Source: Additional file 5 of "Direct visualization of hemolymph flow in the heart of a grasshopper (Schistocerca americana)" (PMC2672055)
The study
The authors inject microbubbles into living male grasshoppers and film the abdomen with synchrotron x-ray phase-contrast imaging (25 keV), to follow the hemolymph (insect blood) inside an opaque animal. Hemolymph itself has almost no contrast against soft tissue, so the bubbles serve as tracers. Injected air gives bubbles of 10–150 µm; the much smaller contrast-agent bubbles are near the limit of visibility.

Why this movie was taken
It is one of several sequences sampling flow at different places along the heart. It shows the 6th abdominal segment in side view, dorsal up and anterior to the right. The dorsal edge of the abdomen is near the top. Diagonal lines from upper left to lower right are margins of the x-ray transparent Kapton tube holding the abdomen. The image is a greyscale transmission projection, so structures at different depths overlap. Single panel; field of view about 1.3 × 0.9 mm; video recorded at 30 frames per second. The printed clock runs from 16:36:40 to 16:36:44.

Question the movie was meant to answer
How do the bubbles in this part of the heart move over time, in which directions and along what paths?

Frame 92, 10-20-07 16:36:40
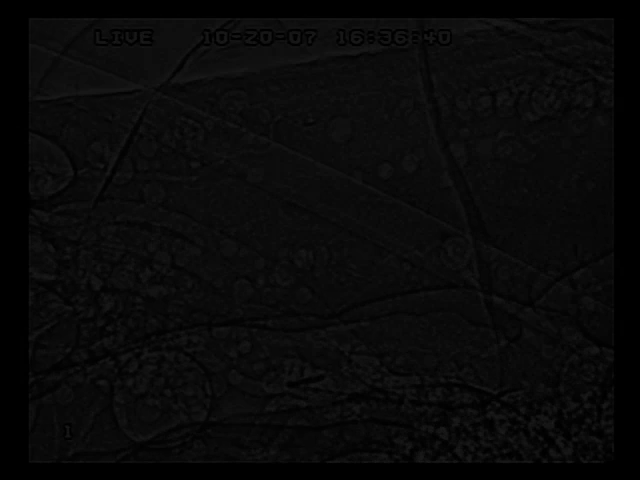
The heart of this grasshopper is the abdominal part of the dorsal vessel, a thin muscular tube under the dorsal body wall. In insects generally, hemolymph enters such a heart through valved ostia, and waves of contraction push it, usually toward the head, into an open body cavity. Alary muscles and the dorsal diaphragm suspend the tube and partly separate the surrounding pericardial sinus from the gut cavity. Oxygen travels mainly through air-filled tracheae, so this flow chiefly carries nutrients, hormones, wastes and hemocytes. Flow can also reverse, and abdominal pumping can add to it. Bubble paths will test which directions occur here.

At this moment the sixth segment holds many rounded profiles beneath the dorsal cuticle, singly and in clusters. Many are roughly 30–60 µm across, fitting injected air bubbles, though some could be fat body or pericardial cells, or tracheae seen end-on. The larger rounded outlines deeper in the body are probably air sacs or tracheae, and the long dark lines may be tracheal walls or membranes. The heart wall itself cannot be traced securely through the overlapping tissues. One frame cannot show the heart's contraction phase, or which bubbles are carried by hemolymph and which are lodged; coming displacement must separate them.

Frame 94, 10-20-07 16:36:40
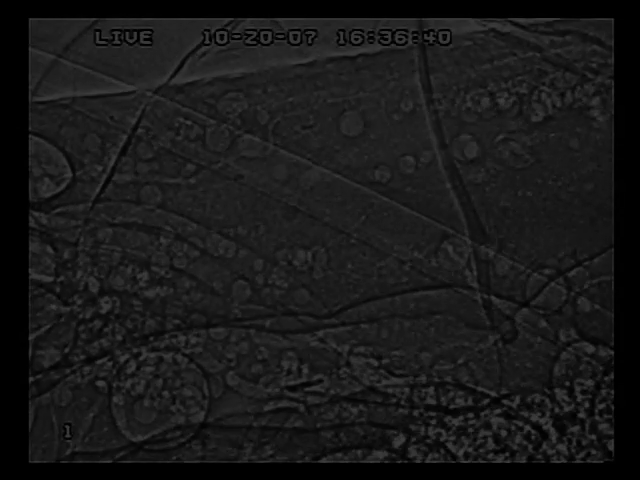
Hemolymph now appears to be carrying some bubbles through a segment that is itself moving. Beneath the dorsal cuticle, one bubble about 50 µm wide shifts roughly 20 µm anteriorly and slightly dorsally, while the nearby pair of smaller bubbles stays almost in place and drifts slightly ventrally. Deeper, the rounded outlines and a looped dark strand creep posteriorly. Because these motions differ, a shift of the whole abdomen cannot explain them all. The large bubble is probably in moving fluid and the pair slowed, lodged or at another depth, although a contracting wall could also nudge a trapped bubble.

Toward the ventral anterior side, a rounded profile about 90 µm across now crosses the dark strands. It may be a bubble or an air-filled structure displaced by body movement; the brightening image makes its arrival less certain. One short anterior step does not establish steady forward pumping, since pulsatile flow or abdominal pumping could produce it too.

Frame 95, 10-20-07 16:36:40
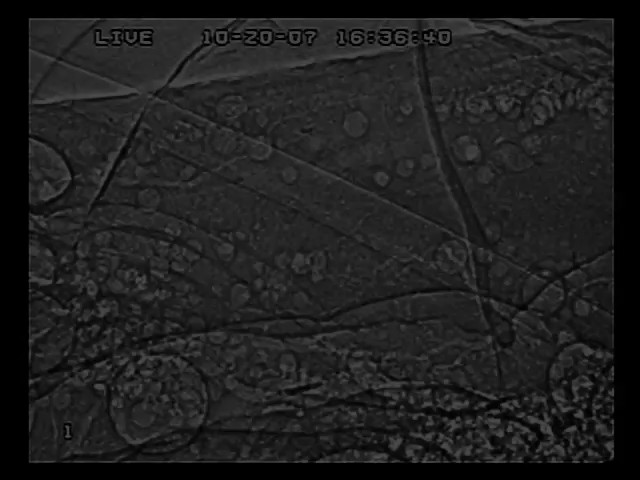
The dominant motion is now of the segment itself: body movement, probably abdominal pumping or the heartbeat tugging on its suspension, carries tissue and bubbles ventrally together by roughly 5–15 µm. The arched strands posteriorly, the bubbles among them and the long deep strands all shift this way, so most of these bubbles give no evidence of flow.

Against that background, hemolymph may still be edging anteriorly beneath the dorsal cuticle. The 50 µm bubble advances under 10 µm, less than in its previous step, without sharing the ventral shift, and a smaller bubble posterior to it advances slightly more. The pair just anterior mostly sinks with the tissue, so it is probably lodged or outside that stream. This weaker advance would fit a fading pulse, but steps this small could also be local wall movement.

The 90 µm profile remains beside the deep strands and sinks with them, making an attached air-filled structure likelier than a drifting bubble.

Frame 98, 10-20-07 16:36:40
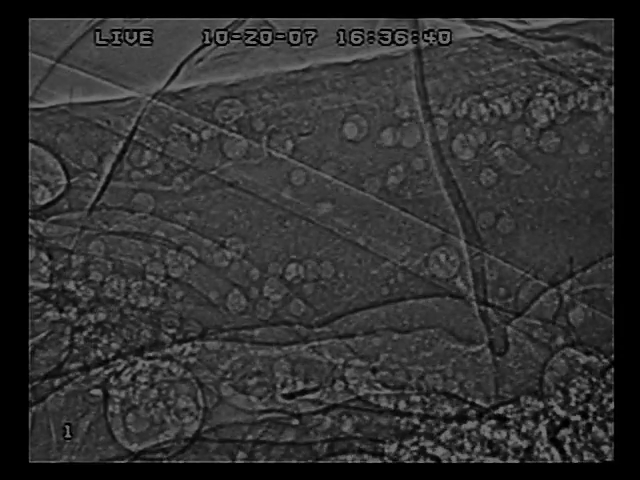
The hemolymph and the surrounding tissue now move in opposite directions. The strands deep in the segment, the 90 µm profile and the loop beside it recoil posteriorly and ventrally by about 15–20 µm in roughly a tenth of a second, continuing the body movement. A bubble in mid-segment instead advances about 20 µm anteriorly, mostly early in the interval, then nearly stops. Fluid is probably carrying it in a brief pulse, as a heart contraction could produce, although pressure from abdominal pumping remains possible.

Beneath the dorsal cuticle, bubbles not evident before now occupy the space just anterior to the 50 µm bubble and shift forward, suggesting a carried group, though the brighter image makes their arrival less certain. The nearby pair also seems to end about 30 µm farther anterior. If these are the same bubbles, my earlier reading of them as lodged was wrong. The 50 µm bubble itself now drifts slightly back and down with the tissue, so adjacent bubbles do not share one uniform stream.

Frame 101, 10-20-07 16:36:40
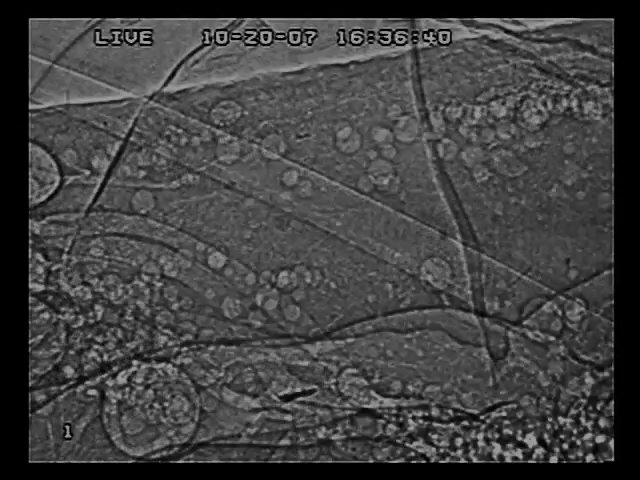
The hemolymph below the dorsal cuticle now seems to reverse. A mid-dorsal bubble cluster edges anteriorly by under 10 µm, then swings posteriorly to finish about 20–35 µm behind its start, depending on how its overlapping members are matched. The row dorsal to it is only just turning: the 50 µm bubble ends some 5 µm farther back relative to the cuticle. The earlier forward pulse has therefore probably given way to backflow, as a relaxing heart or a change in abdominal pressure could produce.

The deep tissues sink while the cuticle hardly does: the deep membranes and the 90 µm profile drop about 20–25 µm ventrally, against only about 2 µm for the profile nearest the cuticle. The viscera therefore move away from the dorsal wall as the flow turns, although which drives which is not shown. The 50 µm bubble sinks less than 10 µm and the adjacent pair rises slightly, so different layers need not move alike.

The dark oblique strand that overlaps the dorsal body edge barely moves as the 90 µm profile slides past it, so my earlier inference that they were attached looks wrong; that strand may lie outside the body.

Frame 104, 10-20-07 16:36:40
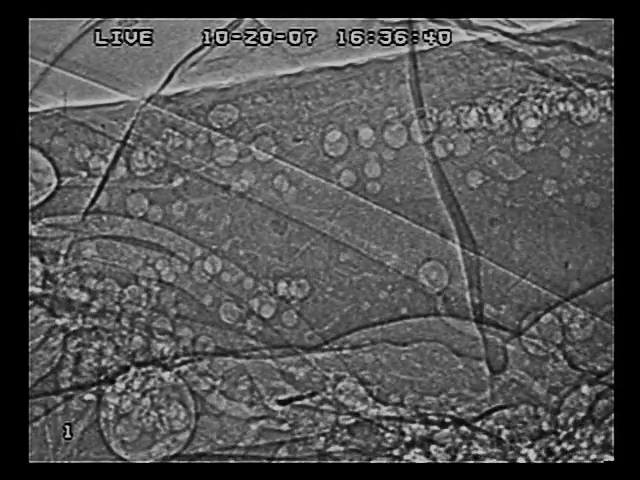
Backflow below the dorsal cuticle continues, now across several bubbles. Three mid-dorsal bubbles in a loose row move posteriorly by about 25–35 µm in roughly a tenth of a second, in small successive steps, while a rounded profile under the cuticle farther posterior recoils only about 8 µm. The surplus motion is best explained by hemolymph carrying the row, and it strengthens the earlier case for reversal.

The cluster just ventral to the row loosens. Its posterior member seems to travel farther back than its neighbour, so the fluid is probably sheared, faster in some layers than others, although bubbles at different depths would also separate in projection. Whether this stream lies inside the heart or in the pericardial sinus remains unresolved.

Deeper, the membranes and the bubbles among the arched strands sink together by about 10–20 µm and again give little evidence of flow. The Kapton margin also appears to sink by several micrometres, so part of that drop may be movement of the holder rather than abdominal pumping.

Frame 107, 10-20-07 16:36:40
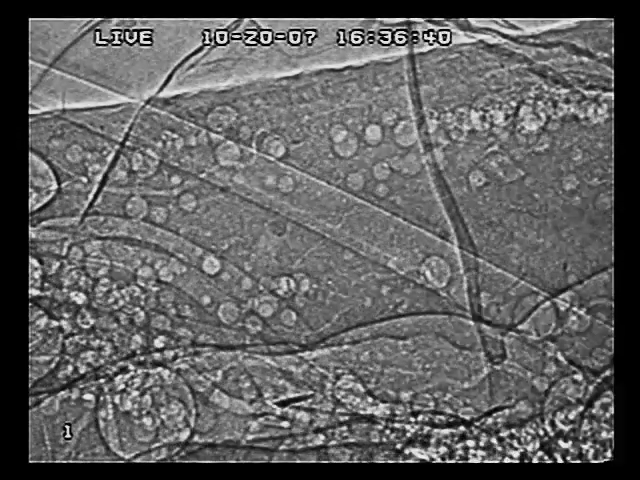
Hemolymph below the dorsal cuticle now turns forward again. The mid-dorsal row, which had been carried back, pauses briefly and then advances about 15-20 µm anteriorly, and the bubbles just ventral to it go with it. A bubble farther posterior gains about 25 µm, mostly late. Meanwhile the rounded profile nearest the cuticle and the bubbles among the arched strands hardly move, so this is not a shift of the whole segment. The fluid is probably oscillating, with about 0.2 s of backflow followed by partial recovery, as a beating heart or fluctuating abdominal pressure could produce.

The deep tissues rebound too: the anterior membrane rises up to 25 µm dorsally, and the large profile (nearer 70 µm than 90) rises about 10 µm. Measured against the cuticle, these tissues sank during the backflow and turn upward as the flow turns forward, so viscera and fluid may share a driver. The dark loop over the ventral end of the oblique strand rises with the membrane while the strand itself stays still, so the loop may belong to the membrane rather than to the strand.

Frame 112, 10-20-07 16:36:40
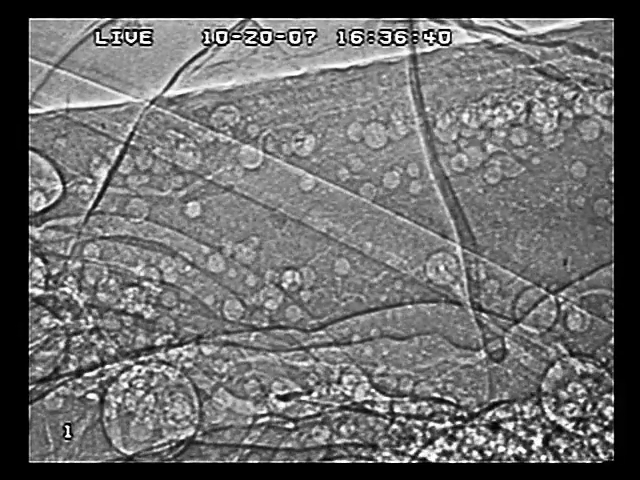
Hemolymph below the dorsal cuticle now drives forward more strongly, extending the turn that began in the last interval. Several mid-dorsal bubbles move anteriorly together by about 45-65 µm in small, fairly even steps over roughly 0.17 s, or about 0.3-0.4 mm/s. The rounded profile nearest the cuticle stays almost still and the bubbles among the arched strands gain only about 10 µm, so the movement is mainly carriage by fluid. The two forward steps together roughly make up the earlier backflow, which fits an oscillating stream with little net transport so far. A heart contraction is a likely cause, but abdominal pumping could add to it, and the vessel wall still cannot be traced.

The deep anterior membrane rises another 20-25 µm dorsally. Its rise is fastest first and the bubbles are fastest slightly later, by less than a tenth of a second, so the surge follows the rise closely. That timing links the flow to movement of the viscera without showing whether the heart, the abdominal muscles or both produce it.

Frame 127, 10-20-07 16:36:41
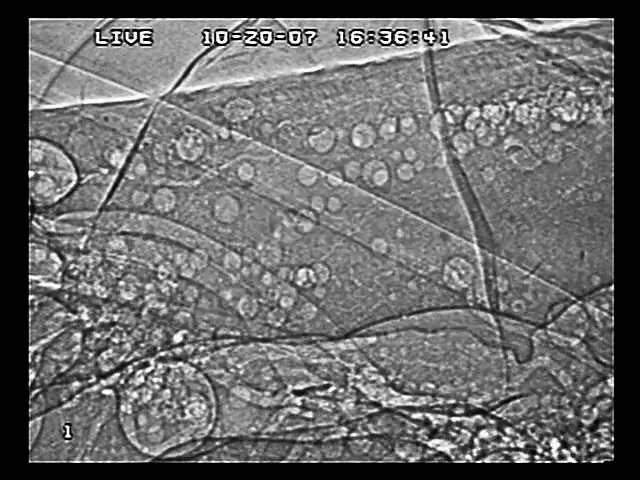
Hemolymph below the dorsal cuticle keeps moving forward for this whole half second, so net transport now exceeds the earlier backflow. Relative to the cuticle, a large bubble of the dorsal row gains about 60 µm, slowing from about 0.3 to 0.15 mm/s without stopping, and a bubble ventral to it gains about 80 µm in 0.3 s. "Little net transport" no longer holds. Separately, the whole segment and the Kapton margin swing anteriorly by about 35 µm and begin to recoil near the end. That recoil makes bubbles look almost stationary while the fluid still carries them.

The flow slows as the deep tissues drop: the large profile sinks about 20–25 µm from the cuticle, and the granular rounded profile at the anterior margin leaves view within about 0.1 s. In the same step bubbles appear ventral to the row, and others then climb from beneath the arched strands toward it, which suggests supply from behind, though overlap could expose some. A pulsing heart fits this slowing forward flow, but abdominal pumping remains possible. The dark loop slides off the oblique strand's end and stays with the lower membrane, so it is part of that membrane.

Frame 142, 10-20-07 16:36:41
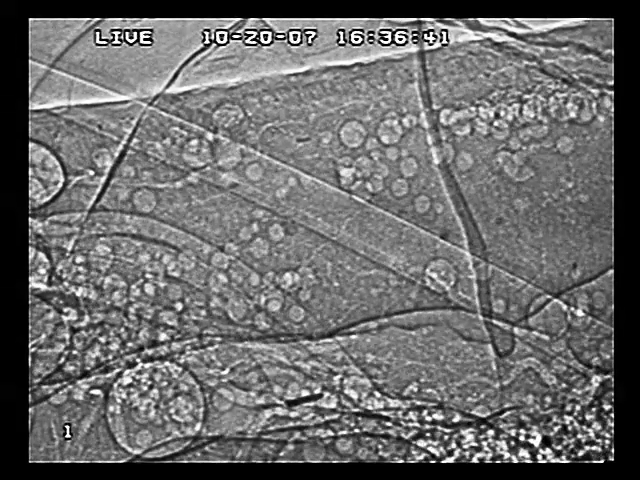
Hemolymph surges forward once more and then turns. In the first 0.27 s the two large bubbles of the dorsal row gain about 65–80 µm relative to the cuticle, peaking near 0.3 mm/s, roughly twice the preceding speed; they then halt and slip back by less than 10 µm. Below them, a small mid-segment bubble climbs about 100 µm anteriorly and 80 µm dorsally in roughly 0.3 s, and a larger one behind it also rises forward, mostly early. Buoyancy could add to the dorsal rise but would not explain the anterior component. The path might be inflow toward the heart, but no ostium or wall is visible.

The surge starts as the deep tissues rise and the granular profile slides back into view. It has ended when that profile leaves abruptly, the deep tissues sink and small bubbles suddenly crowd below the row. The granular profile's earlier exit was therefore one phase of a back-and-forth movement, probably of gut or body wall, and its timing matches the flow. The oblique strand, the profile nearest the cuticle and the Kapton margins shift posteriorly together by about 20–30 µm, undoing much of the previous view shift.

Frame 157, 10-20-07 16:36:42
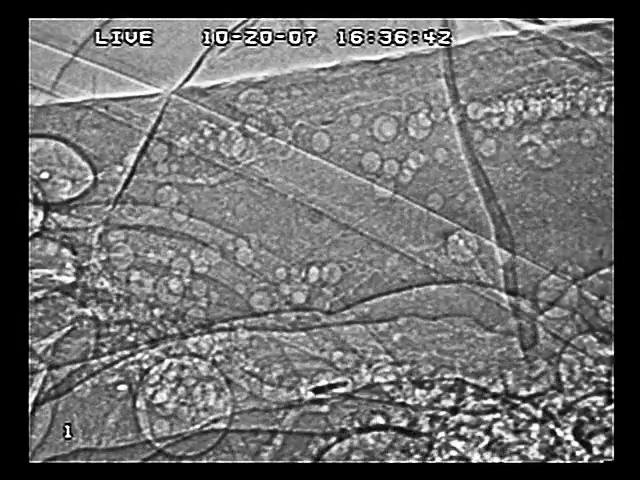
Hemolymph beneath the dorsal cuticle makes only a small back-and-forth swing while the abdomen moves, mostly in the second half of this roughly half-second interval. Relative to the cuticle, the two large mid-dorsal bubbles first slip back a few micrometres, then regain about 10–18 µm at up to 0.06 mm/s, a far weaker forward phase than the last. Most of the 70–80 µm they gain in view is shared with the oblique strand and Kapton margin, which shift about 55–60 µm anteriorly. The cluster ventral to the row thins abruptly as the slip ends.

The deep tissues move independently. The anterior membrane and the large profile rise about 35 µm beyond the shared shift, and the granular profile re-enters abruptly as the cluster thins. The rise is fastest just as the row turns forward, so the pairing seen in the last surge recurs; because the flow is now so weak, the size of the rise does not set the size of the pulse. Bubbles beneath the arched strands thin out, so their earlier crowding need not mean steady supply from behind; displacement or changing overlap could explain both.

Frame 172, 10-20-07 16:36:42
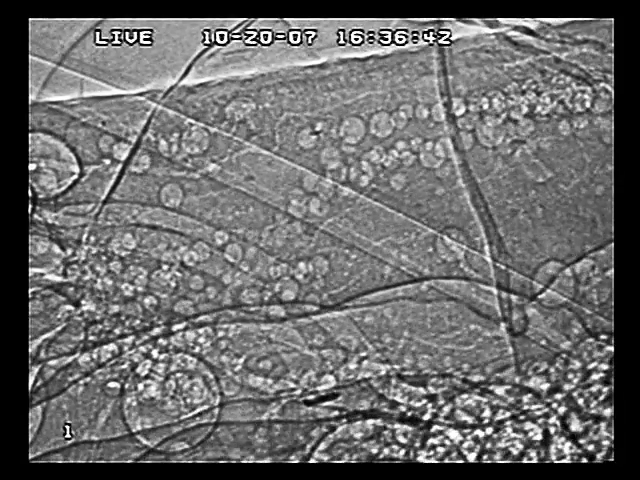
Hemolymph beneath the dorsal cuticle slips backward, while bubbles gather along an oblique path below it. The two large mid-dorsal bubbles finish about 75 µm farther posterior; the strands and Kapton margin also shift back by some 20–30 µm, leaving roughly 40–45 µm of backflow at a steady 0.1 mm/s or less. The dorsal bubble row also extends posteriorly past the anterior strand. This gradual return fits a relaxing heart, with abdominal pressure still an alternative.

Early on, a chain of bubbles enters between the arched strands and the dorsal row within about 0.1 s, while bubbles beneath the strands become crowded again. After this fast entry its members creep forward and dorsally by a few tens of micrometres over about 0.3 s, until the chain reaches almost from the strands to the group below the row. The chain supports my earlier idea of an inflow route toward the heart, although overlap of layers could contribute. The cuticle and the row move smoothly as it enters, so it is a real, local movement.

The deep granular profile disappears anteriorly in that same early step. The lower anterior membrane rises toward the upper one, narrowing the space between them, so gut or body-wall movement again accompanies the change in flow without proving its cause.

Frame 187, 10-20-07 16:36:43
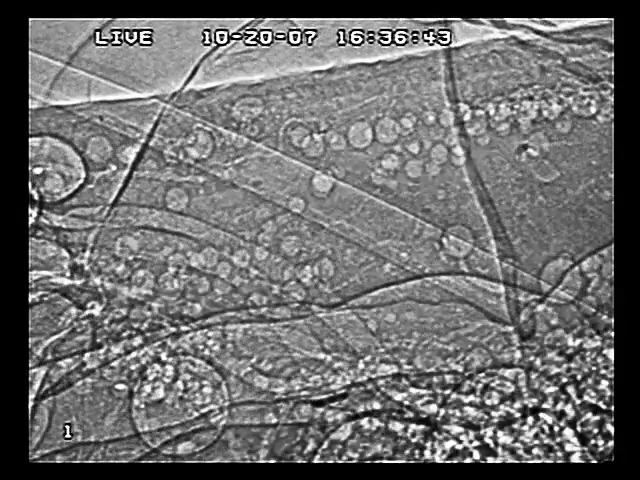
Hemolymph in the dorsal row stands still, while the stream beneath it empties and then partly refills. Relative to the cuticle the two large mid-dorsal bubbles hold within a few micrometres for about 0.4 s, so their 10–20 µm anterior shift in view belongs to the segment. The oblique chain below the row vanishes within about 0.1 s, too fast to follow its members. Later, smaller bubbles gather again below the row, and a roughly 50 µm bubble behind and ventral to them rises some 45–50 µm dorsally in less than a tenth of a second, then holds. Cuticle and row move smoothly through both steps, so these are real bursts of local movement, probably fluid driven to and fro along a ventral path, although changing overlap could contribute.

The granular profile rises into view as the chain vanishes, then withdraws as the group reforms, while the gap between the anterior membranes widens again. The same pairing occurred in the preceding cycles, which suggests that abdominal or gut movement and bubble supply share a rhythm. My emphasis on a relaxing heart should therefore be softened: abdominal pumping may time this ventral movement, and the heart's own beat remains unseen.

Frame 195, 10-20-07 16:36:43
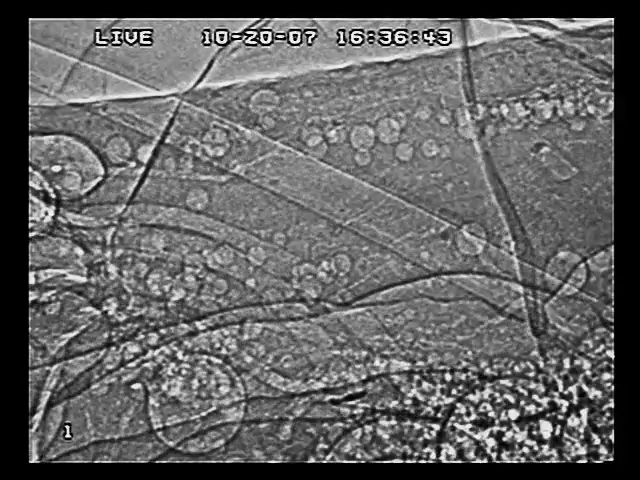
Hemolymph in the dorsal row slips steadily backward, and the stream below it empties again. The two large mid-dorsal bubbles end almost where they began in view, while both oblique strands, the profile nearest the cuticle and the Kapton margin shift anteriorly by about 35-40 µm, implying some 30-35 µm of backward movement relative to the tissue. Both movements are gradual, with the row fastest in the later half at about 0.15 mm/s.

The emptying is different: it happens late, within about 0.07 s. The 50 µm bubble between the arched strands and the row dips 15–20 µm ventrally, and it and its smaller companion then disappear. The group below the row changes at the same moment to an arrangement close to the one it had before the last arrival. This recurrence fits hemolymph carrying some of the same bubbles to and fro better than it fits one-way supply, though changing overlap remains possible.

The deep granular tissue rearranges abruptly in the same step and the upper anterior membrane dips by under 10 µm. Bubble departure and visceral movement therefore remain paired, as in earlier cycles, but neither abdominal pumping nor the heartbeat can be singled out as the cause.

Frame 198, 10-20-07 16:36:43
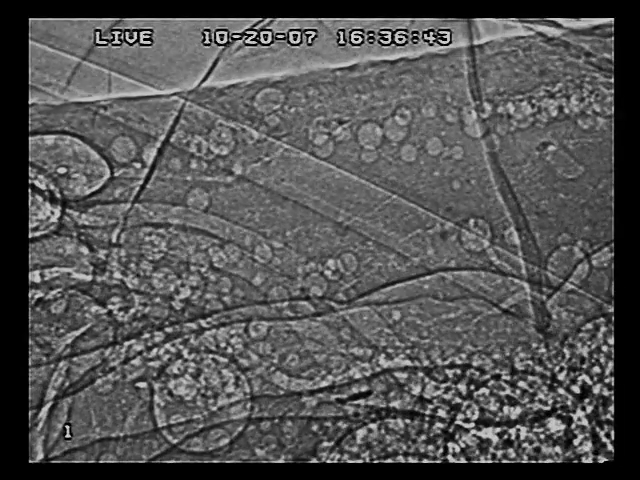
Hemolymph in the dorsal row is nearly idle between pulses. Its two large bubbles finish about 10–15 µm farther anterior, but the anterior strand, posterior strand and profile nearest the cuticle shift about 10 µm the same way, and the smaller bubbles at the row's front gain slightly less. Little movement is left for the fluid to explain, so the last backward slip has ended without a strong forward pulse in this tenth of a second.

Bubbles remain crowded beneath the arched strands, and the group below the dorsal row keeps its reduced arrangement. Fluid may be collecting ventrally before moving on, but overlap could also show bubbles that stay in place.

The deep tissues do move: the granular tissue's anterior edge rises roughly 40–50 µm and the large profile less than 10 µm, while the gap between the membranes barely changes. This continues the visceral shift that began as the bubbles left, and it accompanies the end of the backward slip rather than a surge in the row.

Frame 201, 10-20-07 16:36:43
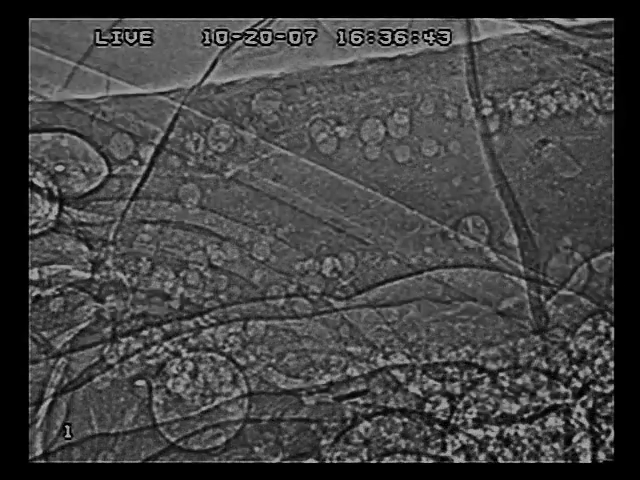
Hemolymph in the dorsal row stays close to idle, with only a faint, uneven drift. The two large bubbles creep about 5 µm anteriorly and 10 µm dorsally in small steps over a tenth of a second, while the oblique strand, the profile nearest the cuticle and the bubble on the deep strands shift about 5–8 µm posteriorly. That leaves roughly 10–12 µm of forward movement relative to tissue. Small bubbles just ventral to them instead slip back about 8–13 µm, as much as the tissue or slightly more. A gentle swirl or shear would fit, as would bubbles lying at different depths or a flexing wall, so this is not yet a new pulse.

A bubble near the arched strands recoils about 18 µm, more than its surroundings, so the fluid there may be edging backward. In the group below the row, the lowest bubble probably rises to join the others, consistent with ventral inflow but hard to match. The granular tissue and membranes now barely move apart from the shared shift, so the previous deep rise has paused without a clear pulse following.

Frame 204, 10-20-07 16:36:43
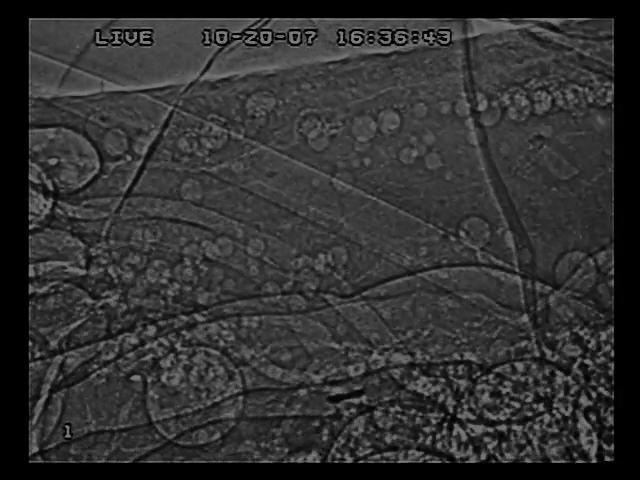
Hemolymph in the dorsal row tips from its faint forward drift into a slow backward one, while the layer just ventral to it rearranges in one quick step. The two large bubbles slip about 20 µm posteriorly, while both oblique strands and the profile nearest the cuticle go back about 12-15 µm, leaving some 6–9 µm of backward drift. Two smaller bubbles beneath them, if correctly matched, instead gain roughly 5-15 µm anteriorly and sink, almost all of it within about 0.07 s. That supports a sheared stream, though different depths could contribute and new bubbles may have replaced the old ones.

The bubble near the arched strands hardly moves while the strands recoil, so its earlier backward edging does not continue. The bubble on the deep strands also stays put, making my use of it as a tissue reference doubtful.

In the same quick step the anterior granular tissue sinks about 20-35 µm and a rounded granular lobe becomes distinct within it, probably gut or another visceral organ shifting. As in earlier cycles, the ventral bubbles and the deep tissue change together and the dorsal row begins to go back, so the two remain linked in time although the cause is unseen.

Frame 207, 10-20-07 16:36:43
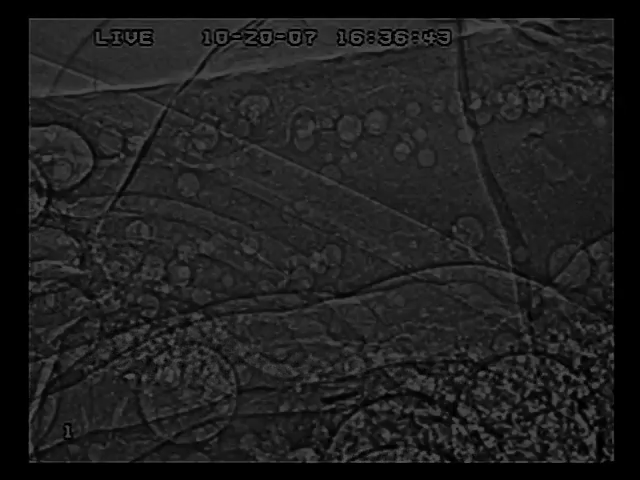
Hemolymph in the dorsal row now slips backward, so the idle spell is giving way to gentle reversal. The two large bubbles travel about 30–35 µm posteriorly over roughly a tenth of a second in fairly even steps. The anterior strand, the profile nearest the cuticle and the bubble on the deep strands go back only about 12–15 µm, mostly early, leaving some 15–20 µm for the fluid to explain. The bubble just behind the pair retreats nearly as far, whereas the row's front and the small bubbles beneath it barely outpace the tissue. The stream is therefore probably sheared, or the wall is flexing locally. Those smaller bubbles do not keep advancing, so their step forward was brief.

The granular lobe rises about 10 µm, partly reversing its sinking, while the backflow continues. The direction of the slow visceral drift therefore does not fix the direction of flow; what has recurred is the timing, with the row going back after each abrupt rearrangement that brings bubbles below it. Fewer small bubbles are evident beneath the arched strands, but the image dims, so loss of supply cannot be inferred.

